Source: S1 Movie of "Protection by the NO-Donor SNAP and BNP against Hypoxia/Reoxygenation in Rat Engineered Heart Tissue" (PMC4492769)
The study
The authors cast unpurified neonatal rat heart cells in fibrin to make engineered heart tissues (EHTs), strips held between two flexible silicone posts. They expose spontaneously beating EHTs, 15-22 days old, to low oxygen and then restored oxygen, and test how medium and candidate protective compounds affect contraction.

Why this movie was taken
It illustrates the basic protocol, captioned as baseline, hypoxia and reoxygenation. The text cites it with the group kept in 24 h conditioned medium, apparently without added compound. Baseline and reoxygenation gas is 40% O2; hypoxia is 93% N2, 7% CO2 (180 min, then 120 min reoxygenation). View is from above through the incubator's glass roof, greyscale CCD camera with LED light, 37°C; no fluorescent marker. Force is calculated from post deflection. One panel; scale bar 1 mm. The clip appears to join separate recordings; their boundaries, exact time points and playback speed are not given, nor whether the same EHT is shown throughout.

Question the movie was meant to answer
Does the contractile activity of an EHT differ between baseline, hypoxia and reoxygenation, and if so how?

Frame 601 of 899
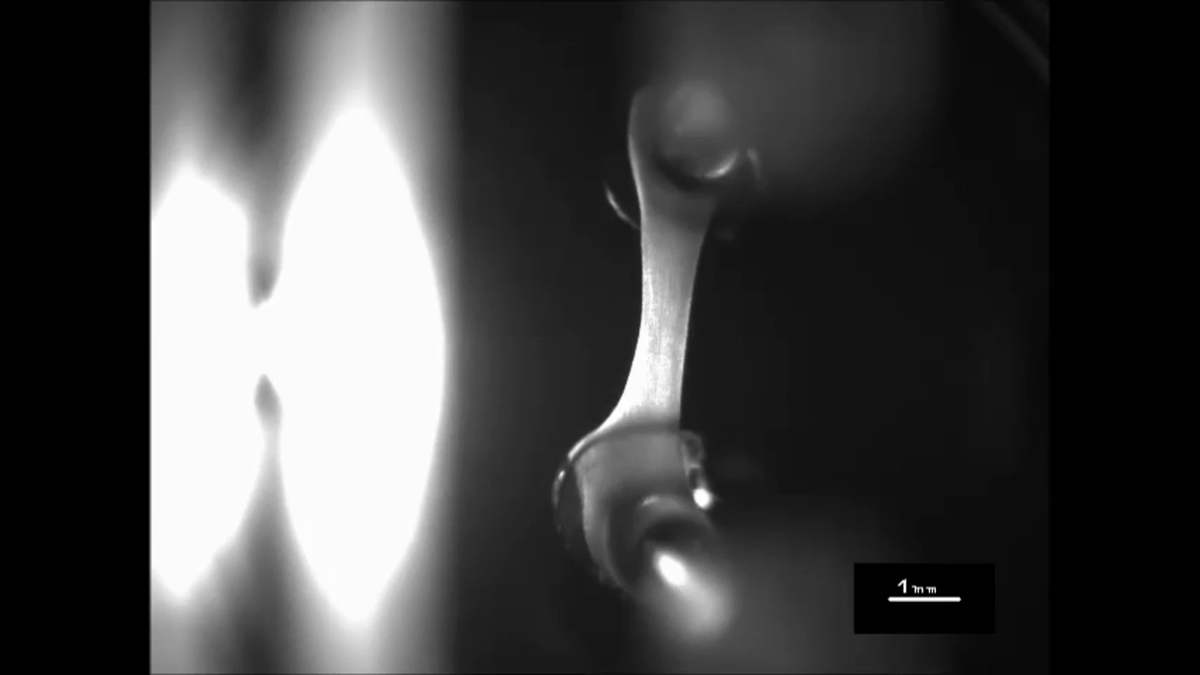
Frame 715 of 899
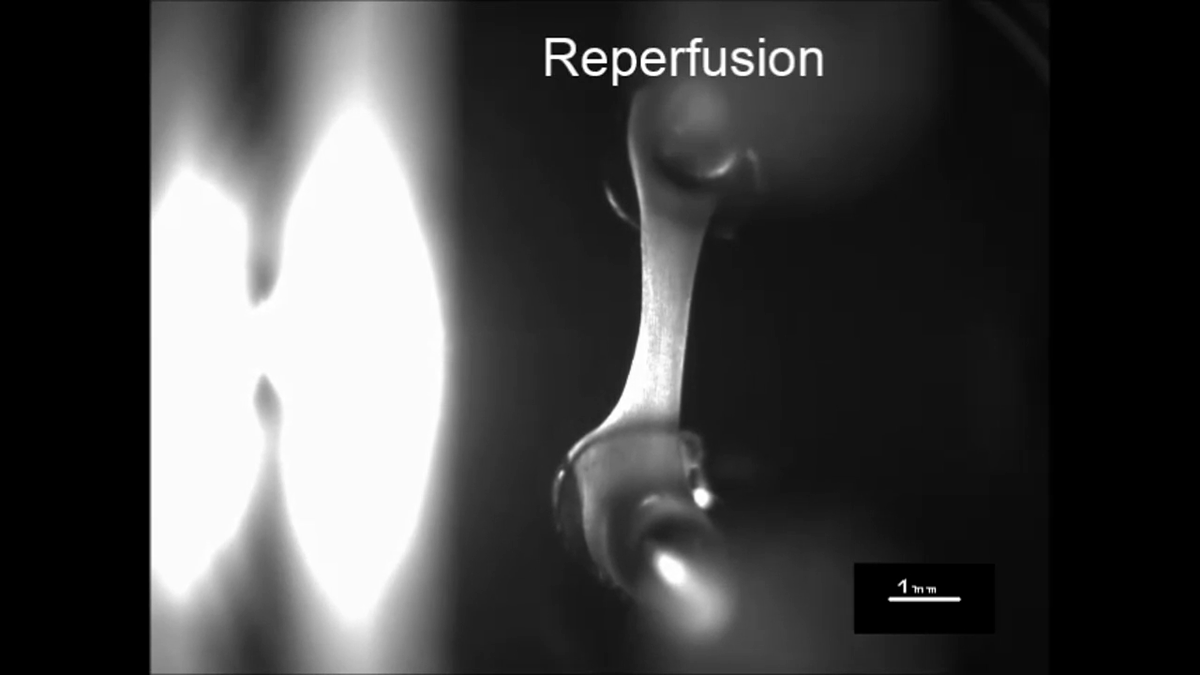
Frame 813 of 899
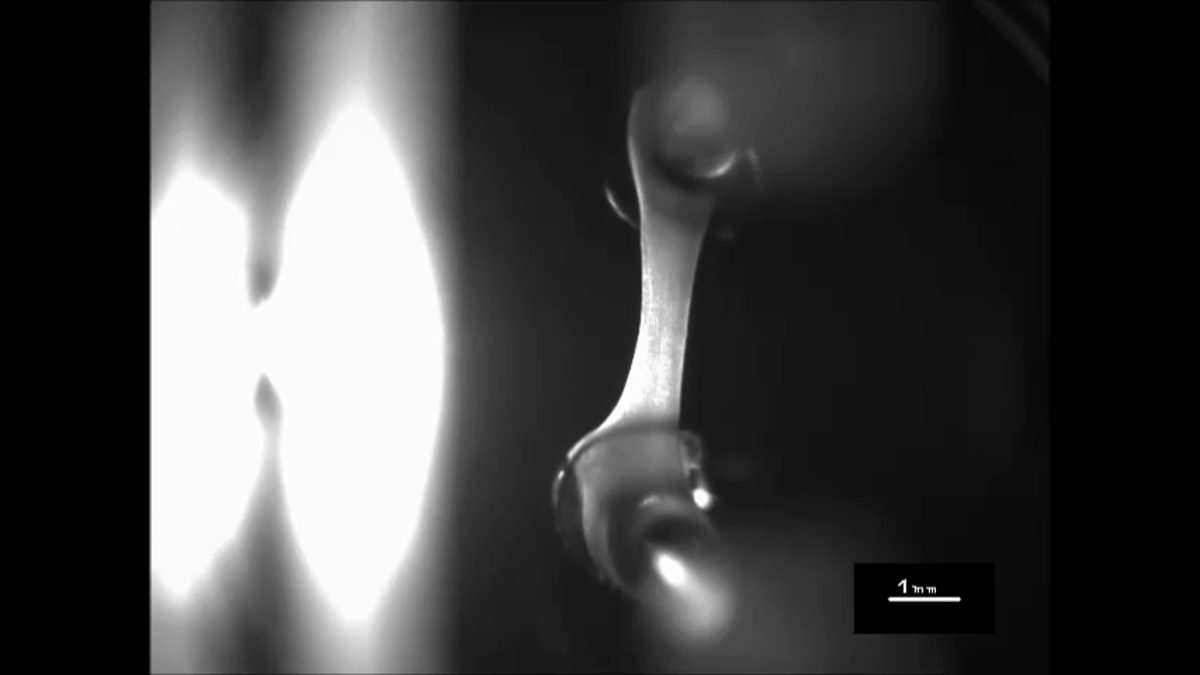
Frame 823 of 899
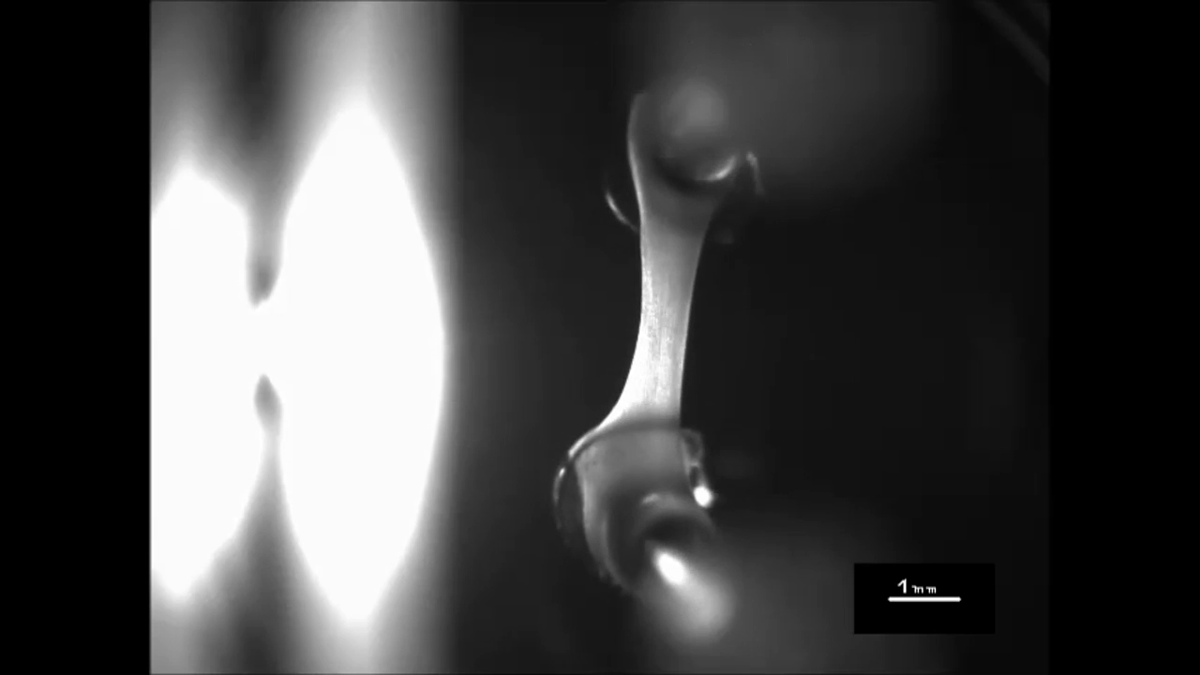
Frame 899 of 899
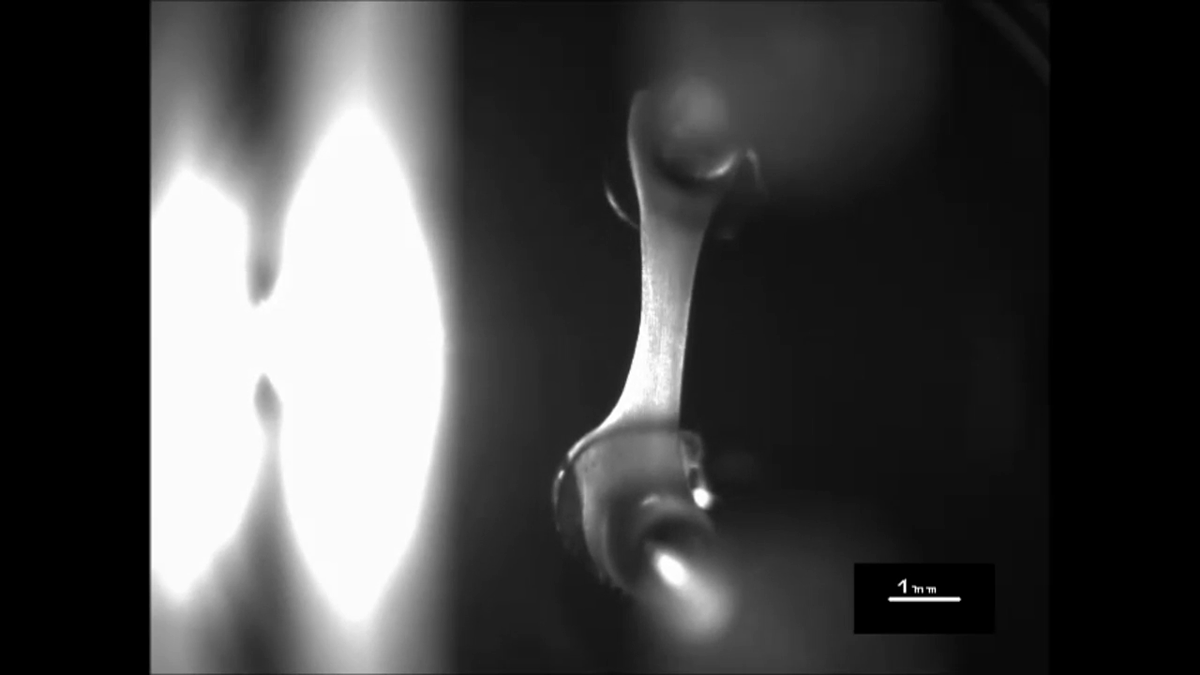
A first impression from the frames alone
Rate and twitch size recover unequally after reoxygenation. Seen: beats near 820, 851 and 879 are 28-31 frames apart, against 8-9 at baseline, while each shortens the strip by about 0.42 mm, roughly 70% of baseline. Relaxation is complete between them. Inference: automaticity or impulse spread may recover later than, or be more sensitive than, calcium cycling and the myofilaments. Alternatives are a burst that is just starting, loss of pacemaker cells, or partial conduction block with missed impulses. Three beats in one strip limit confidence.

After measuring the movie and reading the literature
Heart strip restarts slowly but beats nearly full-size
In the one clip available, a strip of engineered rat heart muscle stays still for most of the time after oxygen returns and then gives three widely spaced beats, each about nine tenths as large as before; the paper already plots the low beat count, and whether beating and strength recover separately was not tested.

First, what cannot be tested: this is one strip, one clip, three beats and two intervals. Pacing at matched rate, electrical or calcium mapping and normoxic movies would be needed to find a cause; the paper offers no other movie.

An engineered strip of neonatal rat heart muscle is filmed before, during and after oxygen deprivation. The first reader saw slow but fairly large beats after reoxygenation and suggested that beat initiation or spread recovers later than the contractile machinery.

I tracked both ends of the strip. At baseline it beat 35 times in 300 frames, every 8.6 frames. In the hypoxia clip it did not beat. After reoxygenation it stayed silent until frame 817, then beat three times, 31 and 28 frames apart. There are no duplicate frames, and no regular hidden beats above 2% of baseline size. So the timing is right. Twitch size is about 92% of baseline, range 84-103% by method, not 70%. Twitch width is unchanged, with a small slow tail.

Does contractility recover before rate? The movie cannot say, and one result speaks against it. Rat engineered tissue has a negative force-frequency relation, as the authors state, so beats 3.4 times further apart should be larger than baseline. In most measures they are slightly smaller, so strength may still be reduced. Normal rat tissues from the same laboratory beat in bursts separated by 30-40 s pauses, which could explain the silence; the baseline clip may itself begin near a burst onset. Ordinary bursts do not explain the slow rate inside the late train, but only two intervals show it. Missed impulses and a rate still climbing remain open. Permanent pacemaker loss is less likely, because 6 of 6 tissues in the group beat again at follow-up.

The paper largely contains the result. It cites this movie for beat counts below 20% of baseline and plots beats and rate-force product; the movie's 9% fits. Dividing the plotted means suggests roughly 75-80% force per beat, my inference. Supplementary figures of the hypoxia phase agree that beating stops; the length and diameter figures appear to show the same curves, so they test little. What remains new is only the direct comparison of rate with twitch size and width in three beats. I judge the observation partly confirmed, the mechanism undecidable here, and the interest low.

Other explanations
Shares overlap.
1. Ordinary burst-and-pause beating caught at the start of a burst (about 45% contributes). For: the same laboratory reports rat EHTs in 8-10 s bursts at 4.4-4.6 Hz with 30-40 s pauses, so beat counts in a window are 'relatively meaningless'; that was with 50 nM epinephrine. The baseline clip may itself start near a burst onset: its first beat is largest and from the longest rest length. Against: intervals inside the late train are 3.4 times baseline, but there are only 2.
2. Restart with rate still rising (about 30%): 31 then 28 frames.
3. Conduction block with missed impulses (about 15%). For: 28-31 frames is near 3-4 baseline cycles (25.8-34.4). Against: nothing above 0.017 mm between beats. Electrical activity without movement, or a small block inside the strip, is not excluded; the in-strip tracking failed.
4. Permanent loss of pacemaker cells (about 10%). Against: 6 of 6 tissues in the group beat at follow-up.
5. Changed playback speed or a splice (about 5%). Against: twitch width in frames is the same, no duplicate frames. A slowed tissue played fast could still mimic this.
6. Tracking error explains the reader's 70%, not reproduced with three landmark pairs.

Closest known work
Nearest: PMC4492769 (source, opened): same experiment, reports lost beats, low rate-force and the negative force-frequency relation. Left as new: only the direct comparison of rate with single-twitch size and width in 3 beats.
PMC4160570 (opened, passages; same laboratory): normoxic rat EHTs alternate fast bursts and pauses; pause-then-beats is the same, but no hypoxia and bursts are fast.
PMC7565486 (opened, passages): rat and human EHT hypoxia-reoxygenation with force as outcome; passages read do not compare rate with force.
PMC9792238 (opened, passages): human stem-cell sheets; beating slows or stops in hypoxia and returns quickly, conduction stays slow. No force measured; the fast rate recovery differs.
PMC7893031 (opened, passages): discusses rate loss in ischaemia through ATP loss and conduction block; no twitch comparison in passages read.

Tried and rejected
Twitch size about 70%: not reproduced. Full recovery of twitch size: not supported; 0.84-0.93 by the first tracker (p about 0.04 against random baseline triplets; below the 5-95% triplet range), though two other landmark pairs gave 0.96-1.03. Frozen frames: none. Hidden regular beats: none above 2% of baseline size. Strain map inside the strip: tracker hit its limits and was noisy, discarded. Resting shortening across the cut: not interpretable.

